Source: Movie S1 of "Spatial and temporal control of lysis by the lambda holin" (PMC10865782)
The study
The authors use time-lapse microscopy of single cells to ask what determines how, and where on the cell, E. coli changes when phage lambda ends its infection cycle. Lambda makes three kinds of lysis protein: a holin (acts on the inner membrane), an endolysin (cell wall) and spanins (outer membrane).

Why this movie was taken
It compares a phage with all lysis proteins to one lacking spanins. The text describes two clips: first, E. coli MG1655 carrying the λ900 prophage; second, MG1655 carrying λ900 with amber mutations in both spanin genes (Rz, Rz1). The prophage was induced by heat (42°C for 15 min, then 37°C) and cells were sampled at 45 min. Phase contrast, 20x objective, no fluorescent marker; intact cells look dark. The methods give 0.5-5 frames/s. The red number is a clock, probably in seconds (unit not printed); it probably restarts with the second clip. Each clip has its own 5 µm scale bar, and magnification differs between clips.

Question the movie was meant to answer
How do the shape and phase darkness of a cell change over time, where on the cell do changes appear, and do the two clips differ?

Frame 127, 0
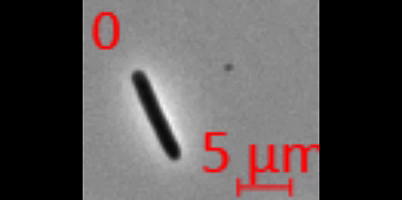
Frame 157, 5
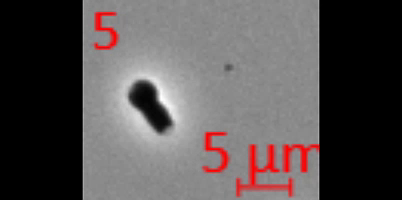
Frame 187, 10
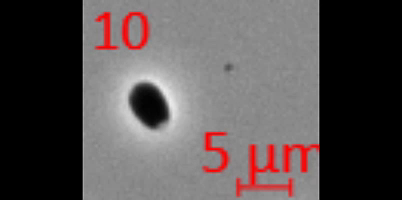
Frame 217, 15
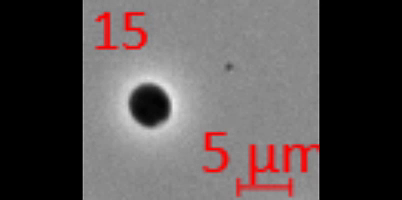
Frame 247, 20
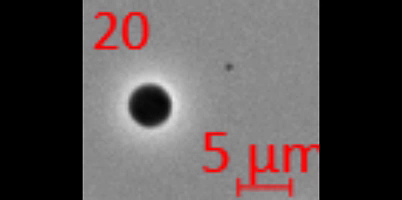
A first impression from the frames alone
A transient pale notch at one polar shoulder shrinks and disappears as the cell rounds. Seen: the pole is smooth at clock 0. A small pale bite at one corner of the blunt pole is present at clock 5 and 10, is a shallow dent at 15 and is absent at 20, with no spilled material. Inference: this could be a fluid pocket between retracted cytoplasm and outer membrane that the swelling cell body refills. It may mark where the wall or inner membrane failed first, with the outer membrane still closed over it. A sealed leak or cell rolling remains possible.

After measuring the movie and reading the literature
Short-lived clear pocket at one cell end
In two filmed E. coli cells lacking the phage's outer-membrane-breaking proteins, one end briefly carried a small pale pocket as the rod collapsed to a ball, and the pocket disappeared as the ball formed; what fills it was not tested.

What fills the pocket could not be tested: no movie opened has a periplasmic, outer-membrane or cytoplasmic-protein label. What follows separates the seen from the inferred.

Without spanins, lambda-infected E. coli cannot open its outer membrane and collapses from rod to sphere. The first reader saw a pale notch at one pole during the collapse. It is there. The clip contains only five different pictures, but the notch is graded: grey level beside that pole goes 155, 161, 180, 191 at clocks 5 to 20. It is a grey shelf with a rounded outer edge, a pocket more than a bite. The intact rod's poles already have a weak halo (167-172), so shape is better evidence than brightness.

Movie S8, another spanin-mutant cell with thioflavin T, repeats it at about 0.38 s per frame. A pale dome appears at one pole as the rod shortens, is widest near frame 92 (edge width 26 px against 13 before) and is gone by about frames 160-180. The other pole stays at 10-14 px from frame 80, although it read 21 and 16 earlier. Dye fills the body and is undetectable in the dome. Thus 2 of 2 untreated spanin-mutant cells in movies show it. An EDTA-treated rounding cell does not clearly do so, making 2 of 3, and the printed spanin-mutant series in Fig 7B and the bottom row of Fig 2B show none.

The best reading, inferred, is a periplasmic pocket: cell body withdrawn, outer envelope closed. A bleb or fold poor in nucleic acid fits as well. Projected area falls in S8 (10137 to 8109 px) and briefly in S1; rounding alone would do that, so a small leak is disfavoured, not excluded.

The stronger claim, that the notch marks the first failure of wall or inner membrane, is not supported. In the one cell that can test it, dye entry and deformation precede the clear pocket. The pocket lies opposite the bulb in one cell and on the first-widened pole in the other.

The paper, the only one opened, reports pale polar spots resembling plasmolysis bays, tied to holin rafts before lysis. Here 2 of 2 poles look smooth until conversion. One printed series of a holin-less cell also shows a pale polar cap, suggesting, not proving, that holin is unnecessary. The text read does not comment on either. Other literature was seen only as abstracts.

So this is a small, real detail of a familiar kind. Membrane and periplasm labels in many cells would show how often it forms and what it holds.

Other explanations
1. Enlarged holin-raft plasmolysis bay (the paper's phase-light spots). For: polar, pale; 33 of 46 raft-forming S105-GFP cells had them. Against: poles look smooth just before conversion in 2 of 2 cells. One printed series of a holin- and endolysin-deleted cell with secreted endolysin shows a pale outlined polar cap before lysis, but that strain has spanins and a different history, so it is only suggestive. A bay below resolution is not excluded. About 15%.
2. Outer-membrane bleb, fold or wall remnant with nucleic-acid-poor content. Fits all pixel data; needs labels to separate. About 20%, overlapping the leading reading.
3. Resealed leak. For: grey polar patch; projected area falls in S8 (10137 to 8109 px) and briefly in S1 (1095 to 1007). Against: a rod turning into a sphere of equal volume loses projected area anyway (geometry), no spilled material is seen, and body ThT rises through conversion. Not excluded for small molecules. About 8%.
4. Rolling, focus, halo or compression. For: weak polar halo in the intact rod; edge width on the other S8 pole is noisy before frame 80. Against: shelf followed over many consecutive frames in S8 while the opposite pole stays at 10-14 px. About 5%.

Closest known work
Nearest and only paper opened: PMC10865782 (source). Same: pale polar spots in lambda lysis, attributed to inner-membrane retraction. Differs: those occur before lysis and with holin rafts. Left as new: a pocket that appears and disappears during spanin-mutant rounding, in 2 cells.
Not opened, search abstracts only: PMC8386018, plasmolysis at the cell tip in mlaE/nlpI mutants by electron microscopy, no phage; PMC7991099, walled to wall-deficient E. coli under penicillin, polar pocket not checked; PMC5295617, spanin genetics. Earlier lambda lysis videos and cryo-EM cited by the source (its refs 15 and 18) were not read and could already show it.

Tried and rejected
Repeated frames: only 5 independent images. Halo artefact: intact poles also have weak halo, so sector intensity alone was judged insufficient. Convex-hull concavity failed to isolate the notch. Visible bulk leak disfavoured, not excluded. S4 wisp counted as negative. 'First failure site' not supported on S8 timing.

